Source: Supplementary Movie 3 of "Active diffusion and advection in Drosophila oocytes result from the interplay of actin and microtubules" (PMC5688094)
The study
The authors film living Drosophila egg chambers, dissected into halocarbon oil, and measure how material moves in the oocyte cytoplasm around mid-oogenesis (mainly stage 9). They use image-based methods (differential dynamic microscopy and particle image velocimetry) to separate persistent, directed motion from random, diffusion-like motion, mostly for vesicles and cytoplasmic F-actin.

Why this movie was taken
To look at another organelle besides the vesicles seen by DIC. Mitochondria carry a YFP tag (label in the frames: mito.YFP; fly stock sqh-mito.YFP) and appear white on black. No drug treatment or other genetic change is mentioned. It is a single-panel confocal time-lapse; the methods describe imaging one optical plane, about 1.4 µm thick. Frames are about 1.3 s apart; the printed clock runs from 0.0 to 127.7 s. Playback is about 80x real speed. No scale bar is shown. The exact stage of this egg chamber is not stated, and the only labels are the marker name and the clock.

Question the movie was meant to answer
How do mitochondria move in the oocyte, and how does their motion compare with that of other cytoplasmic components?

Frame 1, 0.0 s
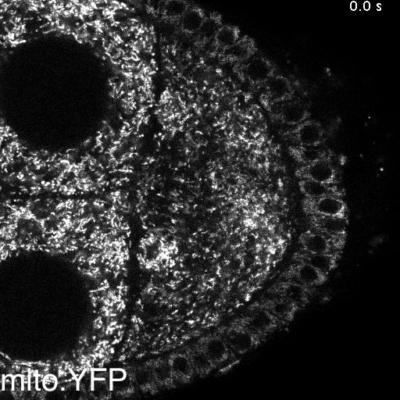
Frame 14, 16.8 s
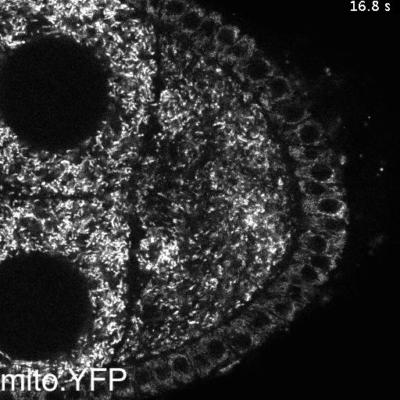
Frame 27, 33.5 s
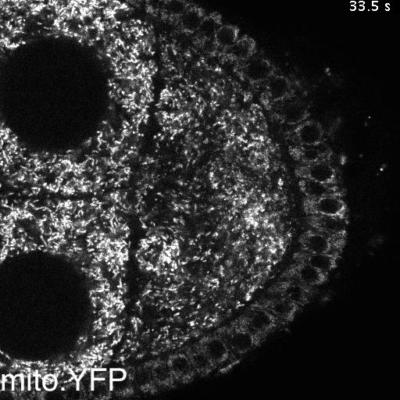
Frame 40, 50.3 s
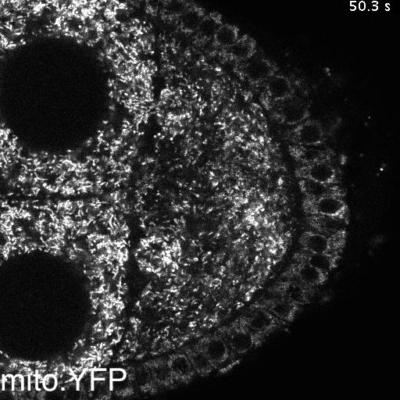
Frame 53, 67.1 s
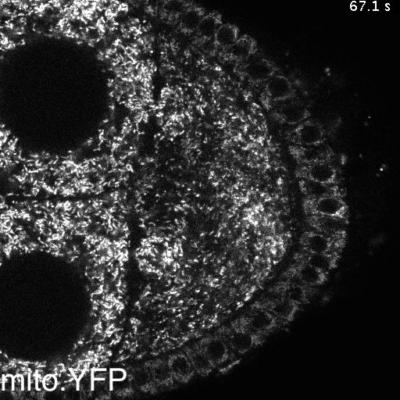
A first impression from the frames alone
The ring-like cluster faces a dense nurse cell patch across an apparently closed border, broadens, and refills its core: possible out-of-plane second canal. Seen: from the first frame the cluster is a nearly circular shell around a poor core. A crowded patch of nurse cell mitochondria lies opposite it across a dark, unbroken border. The cluster is broader from about 60 s onward. Its core fills, holds a clump near 100 s, partly reopens near 117 s, then refills. Inference: a ring canal just above or below the plane could release a plume whose section looks like a shell, as the upper cluster does when it hollows out at 117 s. Alternatives are mitochondria gathered around a large unlabelled body, or a recirculating eddy. The core's accessibility argues against a permanent solid body.

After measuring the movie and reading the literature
Hidden canal likely feeds mitochondria into fly egg
In one filmed fly egg chamber, a ring of mitochondria beside an apparently closed cell border spreads away from that border just as a visible inflow plume does, so it is probably fed by a nurse-cell canal lying just outside the imaged slice.

The canal itself was not seen: there is no z-stack, actin marker or photoconversion, and everything below concerns one cluster in one egg chamber.

Nurse cells feed the Drosophila oocyte through ring canals. One is open in this plane, at the upper border. Lower down, a nearly circular shell of mitochondria faces a dense nurse cell patch across a border that looks closed. Is it a second inflow seen off-axis?

The description largely holds. The shell surrounds a poor core from frame 1, and the cluster grows from 1238 to about 1640 px, at three thresholds, but gradually rather than from 60 s. The core brightens from 64 to 173 by frame 66, then dims to 127. The dark pocket is carried outward rather than reopening in place.

Flow is the main test. Mean motion around the cluster is outward in 10 of 10 time windows and in four PIV settings, in six of eight directions; the two facing the still border are slightly negative. Divergence, 0.0040-0.0049 per frame, exceeds all 85 background boxes (maximum 0.0025; boxes overlap) and resembles the open canal plume, 0.0031-0.0048. A still border could fake a source, so I measured seven other border sites: five show none, two just below the cluster are weakly positive. Static tissue shows no expansion. A sustained source needs material from another depth, and new mitochondria enter the core from its border edge at about 50 s.

Some measurements go against the canal. The nurse-side sink is inconsistent (z -2.7, 0.0, -1.7). The border opposite the cluster is not unusually bright early (19% of rows as bright, 4% late), and only slightly narrower than adjacent rows (7 against 8-9 px). Nuclear areas fall 1-2.5%, so focus change may contribute. No mitochondrion was seen crossing.

I put an out-of-plane canal at about 80%, upwelling without a canal at 8%, with focus change, an eddy or a solid core less likely. The source of material is measured; the canal and its mechanism are inferred.

No other movie carries a mitochondrial label. Actin tufts on closed-looking border in Movies 1 and 2 are only circumstantial. The source paper gives mean mitochondrial speed and diffusion; no figure I viewed shows the cluster. Bulk passage of mitochondria through labelled stage 9 canals is published in PMC8896832. This is therefore an unreported view of a known process; what remains new is the off-axis plume section, and pulsed delivery is speculative.

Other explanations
1. Upwelling of oocyte cytoplasm from another depth meeting the border, no canal, about 8%. For: it also gives a source, and the weaker positive sites below suggest a broader flow. Against: does not explain the dense nurse-like content or facing nurse flow.
2. Focus drift or tilt through a static cluster as the whole explanation, about 5%. For: nuclear areas down 1-2.5%, nurse side shift about 2 px; it may add to broadening and border narrowing. Against: static controls show no expansion (nurse cytoplasm -0.001 and 0.006, follicle layer 0.001), and the source is focal.
3. Recirculating eddy, about 5%. For: mean tangential flow is 0.003-0.036 px/frame in the first five windows, and local tangential components reach 0.04-0.08, with opposite signs on different sides. Against: the mean tangential flow is 0.005-0.008 against 0.044-0.051 radial; opposite signs fit flow away from the border, not rotation.
4. Shell around a large solid body, about 2%. For: dark core at the start. Against: the core fills from 64 to 173 and the pocket moves away.

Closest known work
Nearest: PMC8896832 (opened, passages): at stage 9 mitochondria, Golgi and particles move in bulk through marked nurse cell-oocyte ring canals by dynein-driven advection (mitochondria 117.6 +/- 5.7 nm/s), with kymographs from two canals. Same: bulk mitochondrial inflow and more than one canal. Left as new: only the off-axis view, a shell-like plume section with a measurable in-plane source and one core refilling; its videos were not viewed, so these may show it.
PMC13622435 (opened): stage 10B streaming; no stage 9 canal inflow in passages read.
PMC8106954 (opened): ring canal size; no flow in passages read.
PMC6403103 (abstract only): cytoophidia pass through ring canals.

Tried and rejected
Border artefact of PIV: rejected, 5 of 7 border sites show no source, two near the cluster weakly do. Dependence on PIV lag or window, and on area threshold: rejected. Repeated frames, saturation, whole-field drift: not responsible. 'Broadens from about 60 s': gradual. 'Reopens near 117 s': mainly a displaced pocket. Consistent nurse-side sink: not supported. Distinctive border brightness: not supported early. First script failed on an import. No scale bar, so speeds stay in pixels.

